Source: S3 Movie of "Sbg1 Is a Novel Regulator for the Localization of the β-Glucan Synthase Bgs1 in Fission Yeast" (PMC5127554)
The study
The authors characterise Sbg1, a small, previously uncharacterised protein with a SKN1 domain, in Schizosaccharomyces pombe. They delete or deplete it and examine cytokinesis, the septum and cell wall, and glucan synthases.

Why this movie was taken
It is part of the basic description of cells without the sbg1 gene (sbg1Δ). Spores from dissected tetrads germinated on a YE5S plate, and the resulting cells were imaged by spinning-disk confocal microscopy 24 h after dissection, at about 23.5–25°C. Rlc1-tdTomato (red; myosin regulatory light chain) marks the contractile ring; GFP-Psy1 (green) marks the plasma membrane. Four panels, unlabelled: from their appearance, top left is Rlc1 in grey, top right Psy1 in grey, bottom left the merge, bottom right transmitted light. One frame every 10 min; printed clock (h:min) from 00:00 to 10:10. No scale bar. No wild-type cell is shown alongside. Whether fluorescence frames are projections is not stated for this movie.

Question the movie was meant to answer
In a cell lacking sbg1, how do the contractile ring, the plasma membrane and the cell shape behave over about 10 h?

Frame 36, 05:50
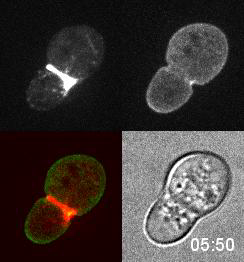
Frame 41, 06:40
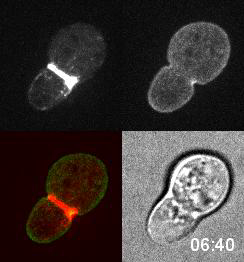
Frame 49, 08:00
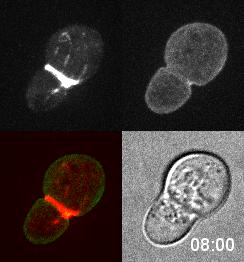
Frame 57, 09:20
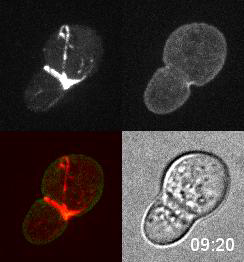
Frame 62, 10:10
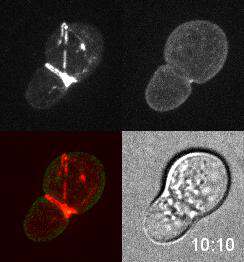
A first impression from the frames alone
A long actomyosin cable spans ring to pole and holds for an hour or more. Rlc1 forms a nearly continuous, straight cable by 08:20, loses its ring-side part, refills and then persists from 09:10 to 10:10 while neighbouring foci remodel. Interphase cables in wild-type cells normally carry little contractile-ring myosin (established knowledge). A cable decorated this strongly and durably may be ring-type actomyosin built lengthwise. It neither shortens nor visibly dents the pole, so it may be anchored but not strongly contractile, or it may be ring material drawn out along the cortex (inference).

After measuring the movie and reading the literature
Long myosin cable joins a stalled division ring
In one yeast cell lacking Sbg1, whose division ring never closes, a bright myosin cable forms along the swollen half and stays for about 50 minutes; one other filmed cell of this mutant does something similar, and the paper's figures show such cables without discussing them.

What cannot be tested comes first: this movie has no actin, nuclear or spindle marker, no depth and no tension measurement. Whether the line is ring-type actomyosin, where it came from and whether it pulls are therefore open.

What is seen, in one cell: before 08:00 the path is near background. At 08:00-08:10 separate pieces appear near the rim and near the ring; at 08:20 they form one line. It breaks up, refills at 09:10 and is fully covered in six consecutive frames to 10:00, with a gap at 10:10. That is about 50 min, slightly less than claimed. It brightens and does not shorten. It ends on the upper-left rim, not at the tip, and bends back there as a hairpin. Repeats and background drift do not explain it.

Results against a clean story: a stricter threshold splits the line in frames 57, 59, 61 and 62, and the opposite side of the lobe has strands covering up to 0.82 of a control line. The special feature is lasting coverage of one path, not the existence of strands.

Repeats: one of three other filmed sbg1Δ cells (S6) has a ring-attached lengthwise cable, joined for 50 min and then shortening into the ring. S2 has a shifting network. S1 shows none in the viewed frames. Viewing every frame, wild-type panels show none; cdc15Δ has brief lengthwise strands in two frames, so strands as such are not specific to this mutant.

The paper prints this kind of structure. S2B Fig shows ring-attached strands in the swollen half. S6C Fig, a bleedthrough control, shows long curved cables from the neck through a round sbg1Δ cell. Fig 1F shows strands under depletion but none in its sbg1Δ row. The passages read discuss slow constriction and sliding only. Elsewhere, ring-attached bundles carrying myosin light chain are known from contracting rings, cps1-191 cells have ring-connected strands, and sbg1 mutant rings unravel.

The likeliest reading is a bundle exchanged with a badly anchored ring (about 60%). Misplaced ring assembly in a later mitosis is a serious rival (about 30%), because the cable joined from pieces and nets become spirals in S6 and S2. The first reader's 'ring-type actomyosin' fits both; 'anchored but weakly contractile' is untested. What remains new is one cell's time course, so the interest is low.

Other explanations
(a) Misplaced ring assembly in a later mitosis while the old ring persists (about 30%). For: pieces appear through the lobe at 07:50-08:00 and join; in S6 frames 25-31 and S2 frames 56-60 a myosin net becomes spirals or hoops; sbg1Δ cells pass through several mitoses. Against: no dense net like those is seen here. Untestable without a nuclear or spindle marker.
(b) Interphase For3-type cable coated with myosin (about 8%). For: lengthwise course. Against: brightness and persistence; no such line in wild-type panels. No actin or formin marker.
(c) Projection of unconnected pieces at different depths (about 2%). For: projection of S3 is not stated; gaps in 52-55 and at the stricter threshold in 57, 59, 61 and 62. Against: one smooth course kept in 56-62.

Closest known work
Nearest: the source paper's own S2B and S6C Figs. Among other papers, PMC5077295 (opened, passages): ring-attached bundles with Rlc1, Rng2, Cdc15 and tropomyosin in S. japonicus, ring-attached bundles also in S. pombe. Same kind of structure; there they accompany contraction and high curvature, here the ring stays wide.
PMC5066963 (opened, passages): sbg1Δ and sbg1-3 rings unravel, slide or dismantle; no such cable in passages read.
PMC4489101 (opened, passages): cps1-191 cells have Rlc1 strands connected to the ring, as do pxl1Δ.
PMC5863765 (opened, passages): bundles favour the path of least curvature in spheroplasts.
PMC11433389 (opened, passages): shedding along the septum.
PMC3419747 (opened, passages): ring collapse under stress.
Left as new: only the time course in one cell - pieces joining, brightening, staying about 50 min without shortening, with a hairpin at the rim.

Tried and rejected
A fixed-window row maximum was confounded by the ring and drift; replaced. Automatic longest-structure length in wild type (peaks 56-62 px) merges neighbouring rings, as the full montage shows (frames 14-16), so absence in wild type rests on viewing every frame. My earlier statement that cdc15Δ has only spots and short streaks came from sampled frames and was wrong: lengthwise strands occur in frames 28-29. 'About 70 min' for S6 is narrowed to 50 min joined. Lobe area too noisy (5845-6544 px) to test denting. Ring-to-cable transfer not measurable (saturation). Searches in checks: no title or opening describes a persistent lengthwise cable in bgs1 or sbg1 mutants.

